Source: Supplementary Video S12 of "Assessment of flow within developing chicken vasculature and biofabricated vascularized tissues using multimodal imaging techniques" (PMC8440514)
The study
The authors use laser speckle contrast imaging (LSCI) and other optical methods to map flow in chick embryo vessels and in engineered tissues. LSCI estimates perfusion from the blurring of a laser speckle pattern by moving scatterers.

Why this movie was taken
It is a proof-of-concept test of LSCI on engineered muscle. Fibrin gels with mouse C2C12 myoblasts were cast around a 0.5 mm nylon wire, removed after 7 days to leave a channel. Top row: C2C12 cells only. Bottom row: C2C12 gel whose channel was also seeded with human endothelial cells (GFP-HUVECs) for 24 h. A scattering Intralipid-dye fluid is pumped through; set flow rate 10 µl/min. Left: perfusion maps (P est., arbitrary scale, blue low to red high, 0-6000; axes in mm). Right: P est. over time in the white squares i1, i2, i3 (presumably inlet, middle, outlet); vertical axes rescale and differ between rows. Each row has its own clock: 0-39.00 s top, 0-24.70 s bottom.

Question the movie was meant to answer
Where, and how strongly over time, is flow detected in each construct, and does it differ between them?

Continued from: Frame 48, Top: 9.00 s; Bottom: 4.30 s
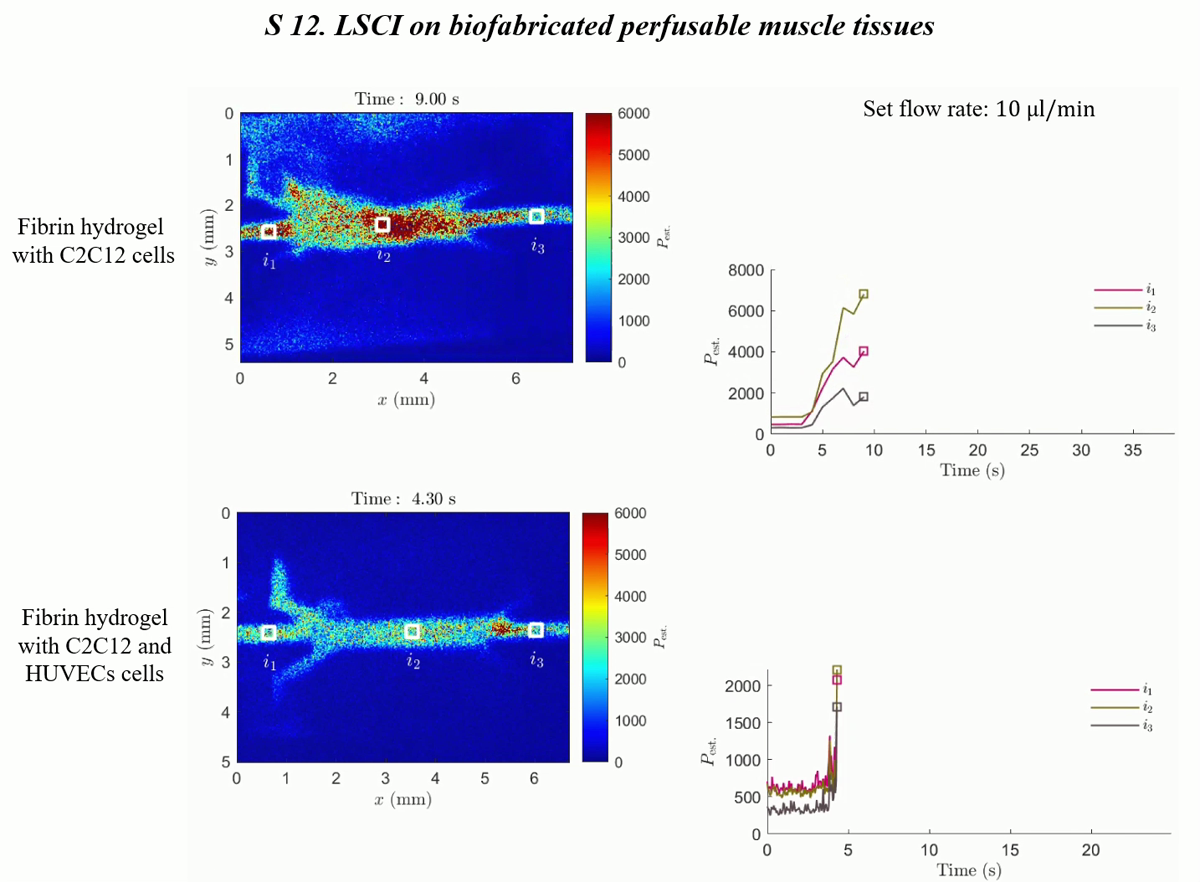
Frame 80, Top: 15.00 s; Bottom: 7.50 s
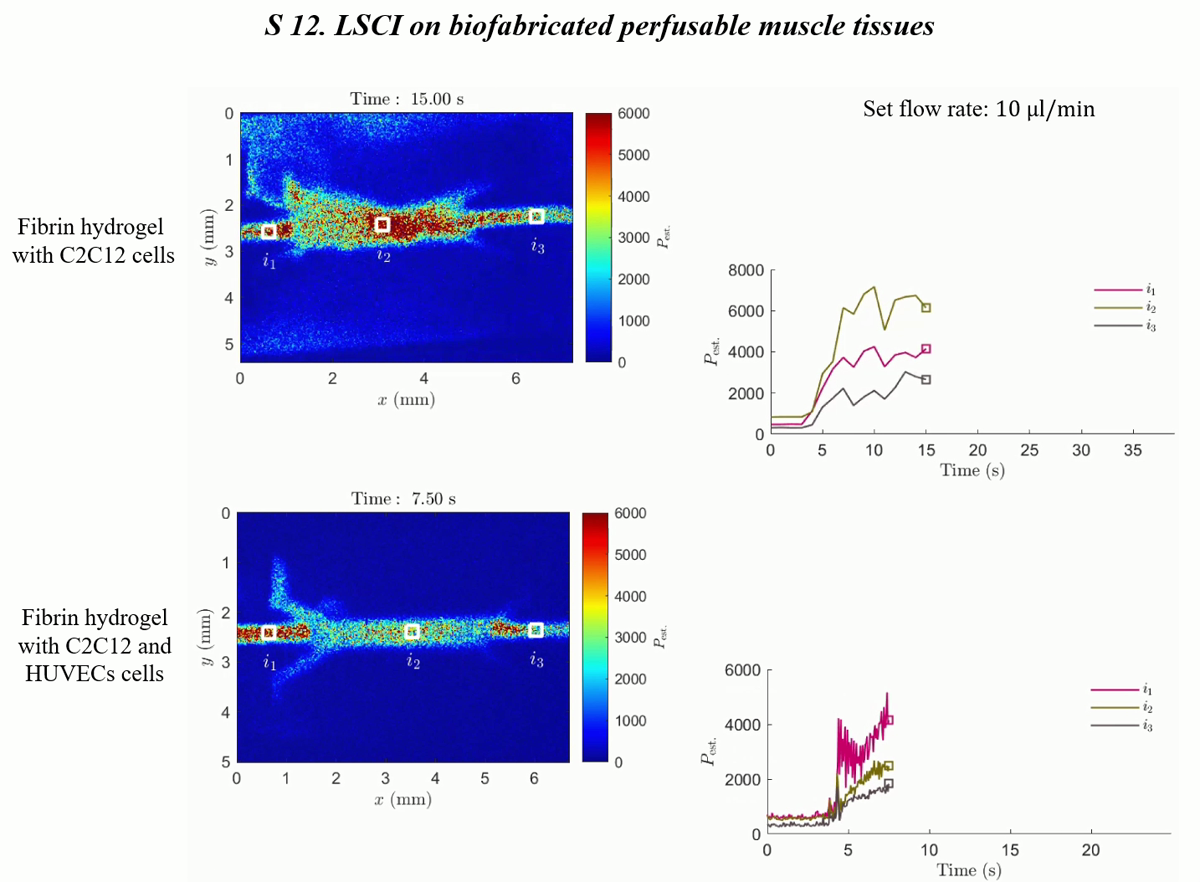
The HUVEC-seeded construct now carries sustained, still-building flow. After the 4.3 s surge, i2 and i3 fall to about 1000, then climb steadily from about 4.6 s, while i1 swings between roughly 1800 and 4100 until nearly 6 s before climbing too; the sites reach about 4150, 2500 and 1850. The inlet's swings barely reach downstream, so soft fibrin or tubing may absorb them, or local motion at the inlet connection may cause them. The inlet stream is narrower than the lumen and ends squarely between the arms, so i1 probably lies in an inserted tube rather than in the cell-lined channel. P est. falls sharply where that stream opens into the lumen and rises again at the narrowing before i3, as expected when the same flow crosses changing widths. Both arms brighten far less than the lumen, so they are probably gaps beside the tube with little through-flow.

The C2C12-only construct reaches an uneven plateau near 4150, 6150 and 2650. All sites dip at 11 s, then recover, with the outlet gaining most. Its gel margins dim and brighten too, so bulk motion contributes. Inlet readings now match between constructs; the middle differs most, and lumen shape could explain that without an endothelial effect.

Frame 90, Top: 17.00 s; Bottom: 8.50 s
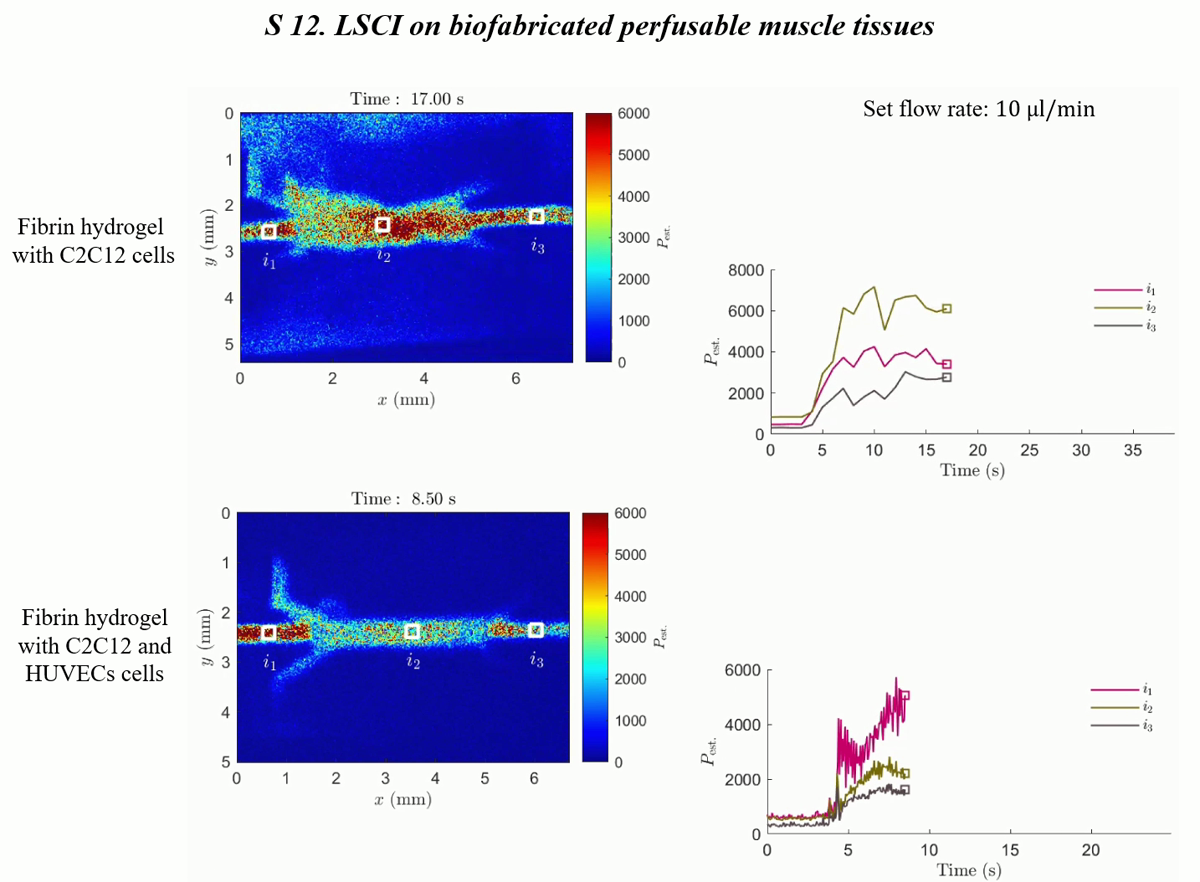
Flow in the HUVEC-seeded construct is levelling off downstream while its inlet keeps speeding up. P est. at i1 climbs noisily from about 4150 to 5050, but i2 and i3 stop rising near 7.5 s and ease to about 2200 and 1650. My "still-building flow" therefore now holds only for the inlet. In a rigid, sealed channel, more inflow should raise all three sites, so the mismatch suggests fluid taken up by stretching fibrin, a loss along the way, or a faster local jet at the inlet. The side arms and surrounding gel do not brighten, so the map gives no support for a large leak, though slow seepage could be missed.

The C2C12-only construct holds its plateau: i1 falls to about 3400, within its earlier swings, while i2 and i3 stay near 6100 and 2750. The inlet match between constructs was thus momentary. The middle still differs nearly threefold, but lumen shape and depth remain sufficient explanations without endothelium.

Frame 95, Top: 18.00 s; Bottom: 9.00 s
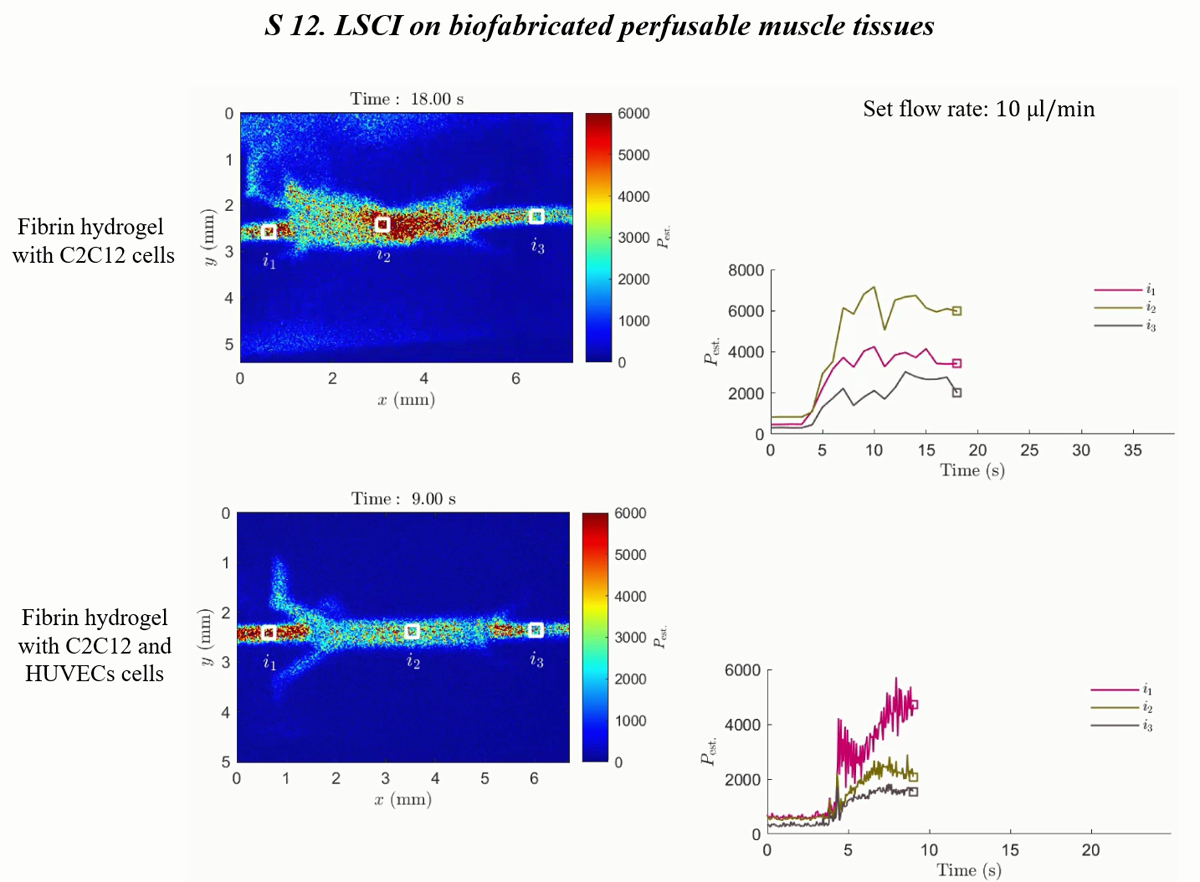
The HUVEC-seeded construct is settling into a plateau along its whole lumen. P est. at i1 swings between roughly 4300 and 5300 and ends near 4700, below its peak of about 5700 near 8 s, so my statement that the inlet "keeps speeding up" no longer holds. i2 and i3 ease to about 2050 and 1550; one brief spike at i2 is not matched at i3. With the inlet levelling off, continued filling of stretching fibrin is less needed to explain the mismatch between sites, and differences in lumen width become more likely. The arms stay dim and the gel dark.

In the C2C12-only construct, i1 and i2 hold near 3450 and 6000 while i3 falls from about 2750 to 2000. The gel margins dim in the same sample, so part of the earlier outlet reading was probably bulk motion, although a real drop in outflow remains possible. The flare does not widen, so fluid diverted into the gel is not evident.

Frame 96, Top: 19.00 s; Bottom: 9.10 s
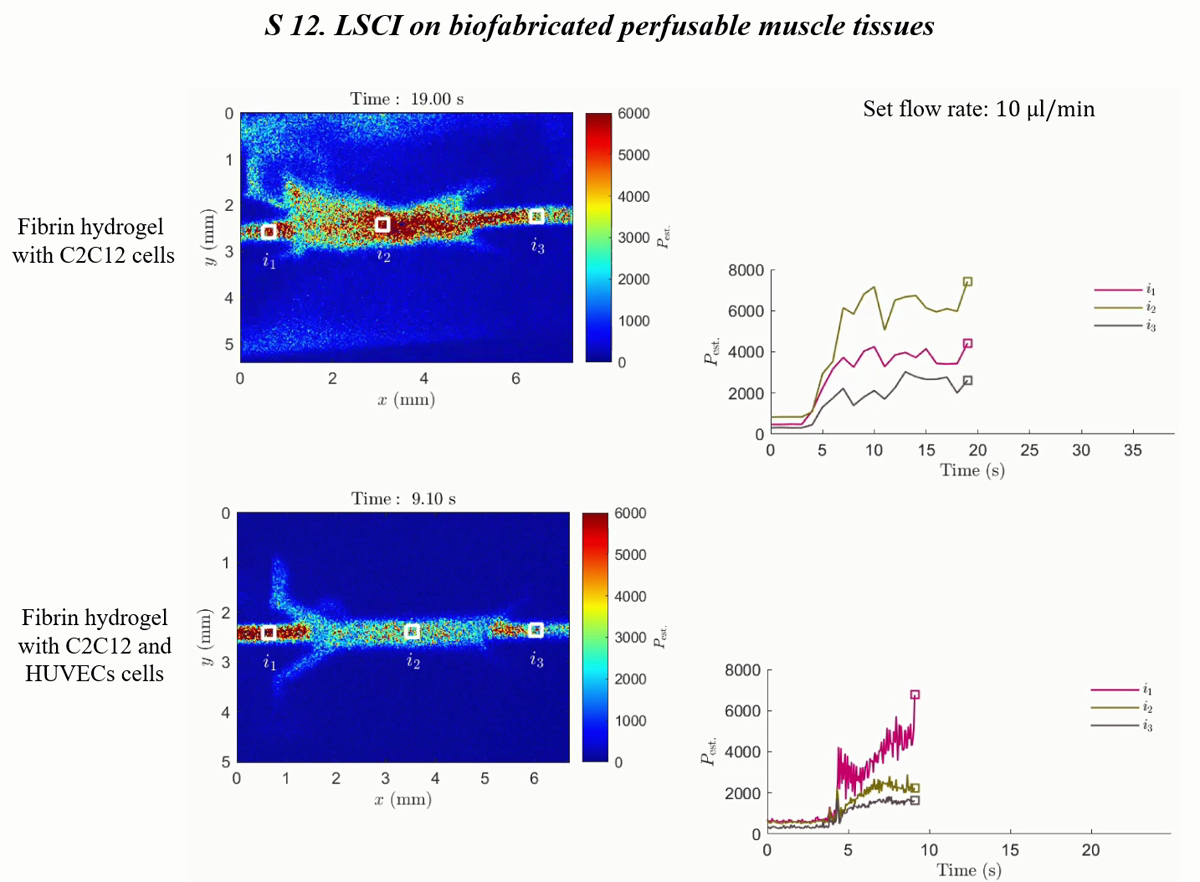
The C2C12-only construct reads higher along its whole lumen, but probably not from a surge of flow alone. In one second P est. climbs from about 3450 to 4400 at i1, 6000 to 7400 at i2 and 2000 to 2600 at i3. These gains of roughly a quarter to a third could reflect a shared pressure rise in one connected channel, perhaps from an uneven pump. However, gel well away from the channel brightens by about the same fraction in the same sample, so movement of the whole gel could explain much of the change. The flare's outline stays put, so no new leak shows. The outlet's recovery makes a lasting loss of outflow unlikely.

In the HUVEC-seeded construct, i1 jumps from about 4700 to 6800 within 0.1 s, while i2 and i3 barely rise, to about 2250 and 1650. My "plateau along its whole lumen" is therefore uncertain at the inlet. A pump pulse absorbed by soft fibrin or local motion could explain it, but speckle noise is also amplified at high P est., and this is one sample. The arms and gel do not brighten.

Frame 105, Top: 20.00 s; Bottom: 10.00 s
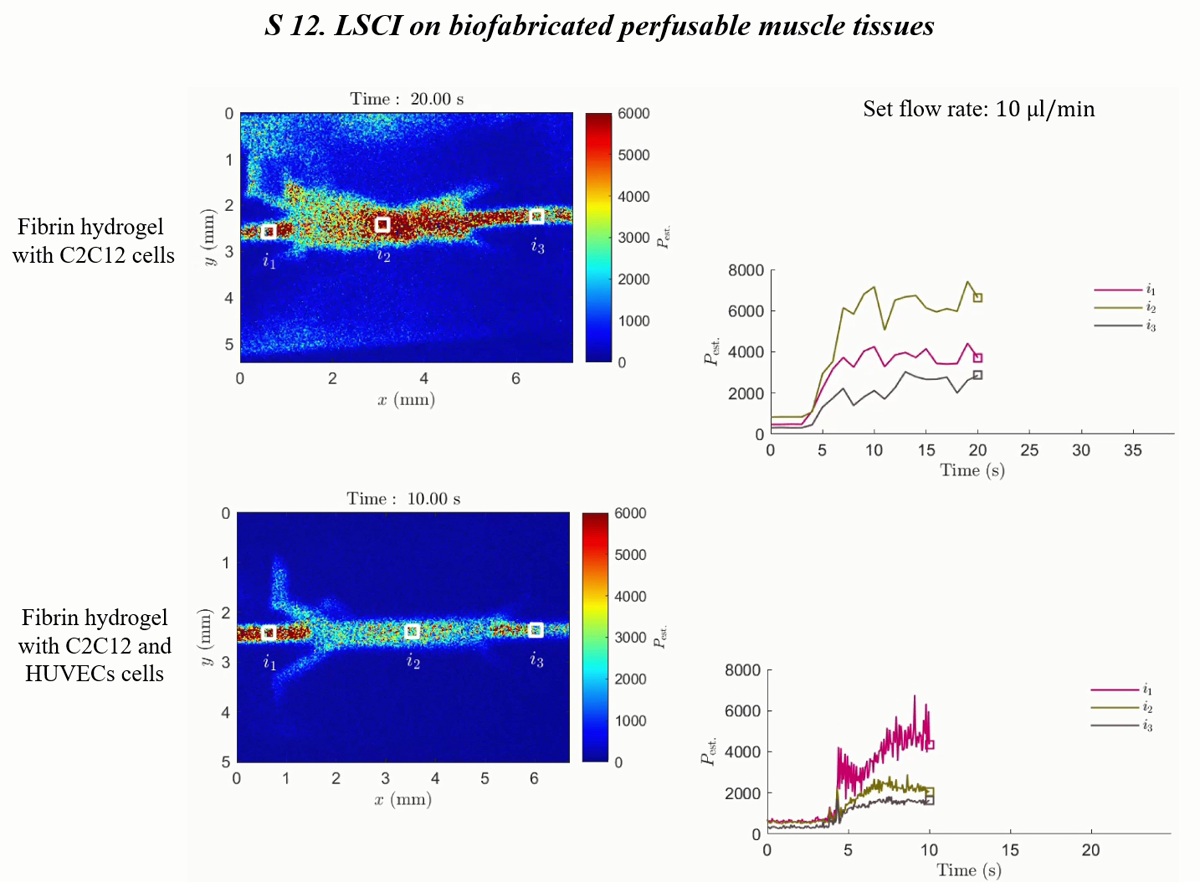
The HUVEC-seeded construct holds a noisy but sustained flow, with the inlet fluctuating around a plateau rather than accelerating. P est. at i1 falls from 6800 to about 4200 within 0.1 s, spikes again to about 6300 near 9.8 s and ends near 4300, while i2 and i3 stay close to 2100 and 1600. The 9.1 s jump was therefore a transient, and the inlet plateau I doubted largely stands. Pump pulses damped by soft fibrin, motion at the inlet or speckle noise could all cause such isolated spikes. Signal stays within the lumen and dim arms, so these bursts open no visible new leak.

In the C2C12-only construct, drive probably eases: P est. falls to about 3700 at i1 and 6650 at i2 even though the gel margins brighten. The outlet instead rises to about 2900, by about the same tenth as the margins, so bulk motion can account for it and extra outflow is not shown. These changes are within the plateau's earlier swings. The flare's outline does not change.

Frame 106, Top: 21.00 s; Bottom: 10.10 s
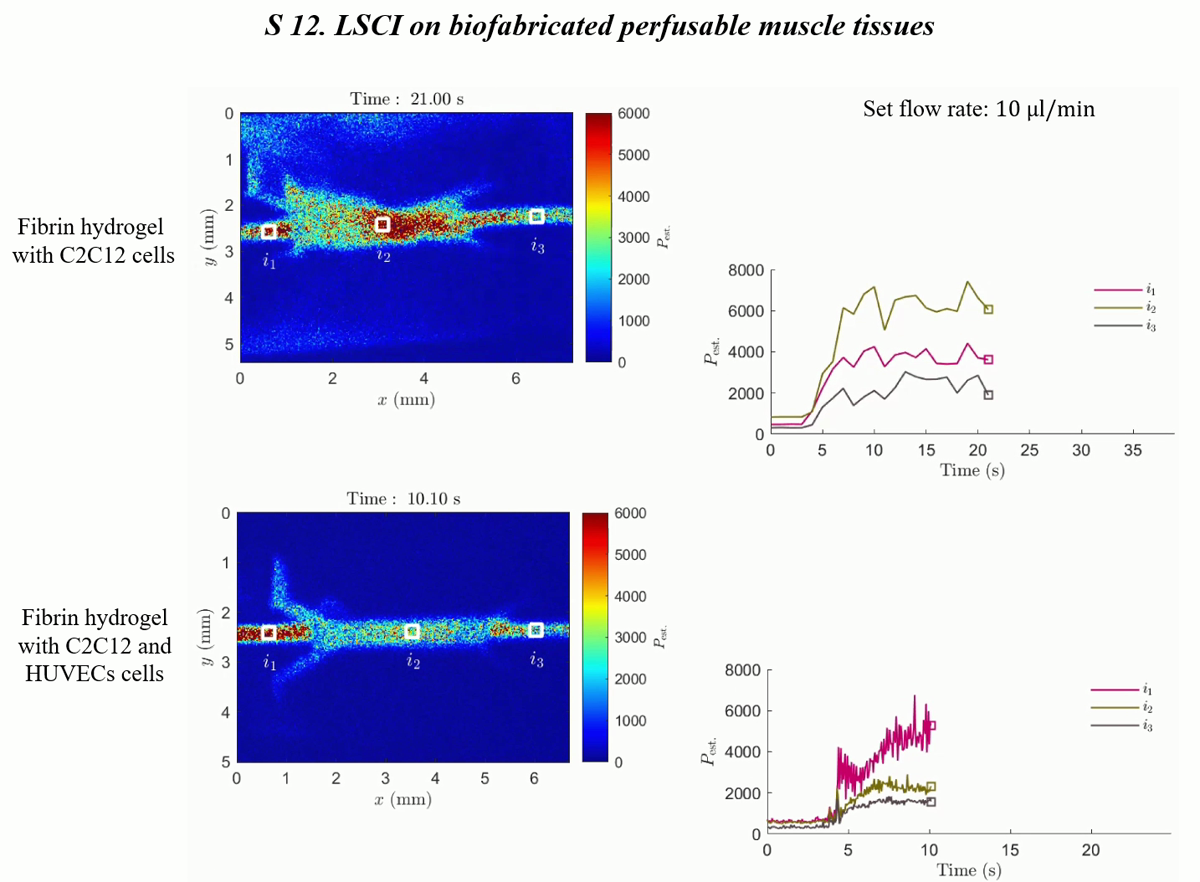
The C2C12-only construct shows another outlet dip that probably does not mean lost outflow. P est. at i3 falls from about 2900 to 1900 and the whole outlet stream weakens, yet i1 barely changes (about 3700 to 3600) and i2 eases from about 6650 to 6050. Gel on both sides of the channel dims by nearly 30% in the same sample, close to the outlet's own loss, so the outlet reading seems to follow motion of the whole gel more than flow. Similar outlet drops came at 8, 11 and 18 s, each followed by recovery, which also argues against a blockage. Soft fibrin briefly storing fluid, fluctuating back-pressure at the outlet or a faster pump pulse sampled once per second remain possible. The flare's outline stays put, so diversion into the gel is still not evident.

The HUVEC-seeded construct keeps its sustained flow: i1 rises from about 4300 to 5300, within its usual scatter, while i2 and i3 stay near 2300 and 1550.

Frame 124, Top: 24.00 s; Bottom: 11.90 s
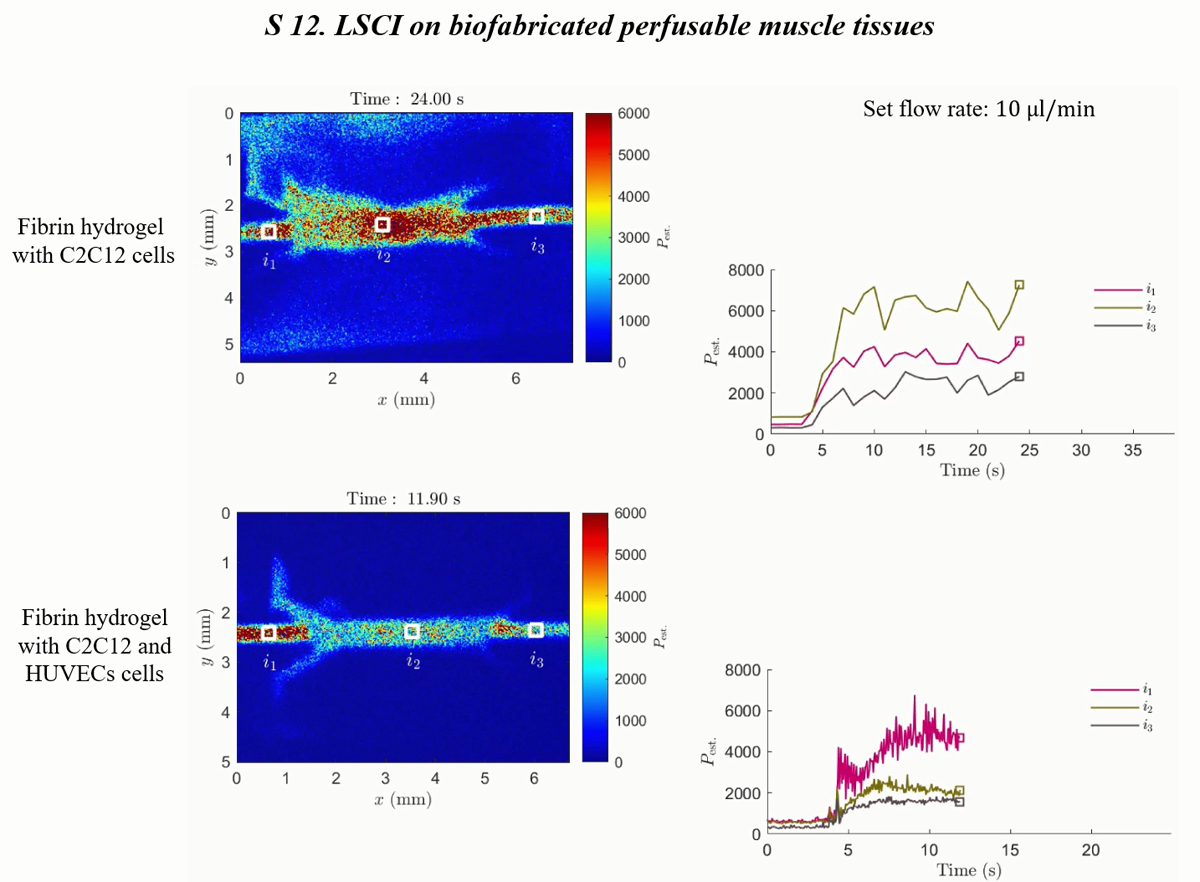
The C2C12-only construct passes through a brief lull and then a rise shared by its whole lumen. At 22 s, P est. dips to about 3450 at i1 and 5050 at i2, while i3 has already begun to recover. By 24 s all three sites have climbed to about 4500, 7250 and 2800, gains of roughly 30-45%, and the outlet stream is restored. That supports reading the 21 s outlet drop as unsteadiness rather than a blockage. The gel margins brighten by about 25-35% with the rise, so bulk motion probably accounts for much of it; the middle's gain is somewhat larger, so a real increase in drive is possible. The inlet's peaks come at irregular intervals of 2 to 5 s, so no steady pump rhythm shows at this sampling rate. The flare's outline shows no contraction that would implicate the myoblasts, and no spreading leak.

The HUVEC-seeded construct holds its sustained flow, near 4700, 2100 and 1550, with fewer large inlet spikes after about 10.5 s. Its arms stay well below the lumen and its surrounding gel stays dark, so confinement persists, but an endothelial cause remains unproven.

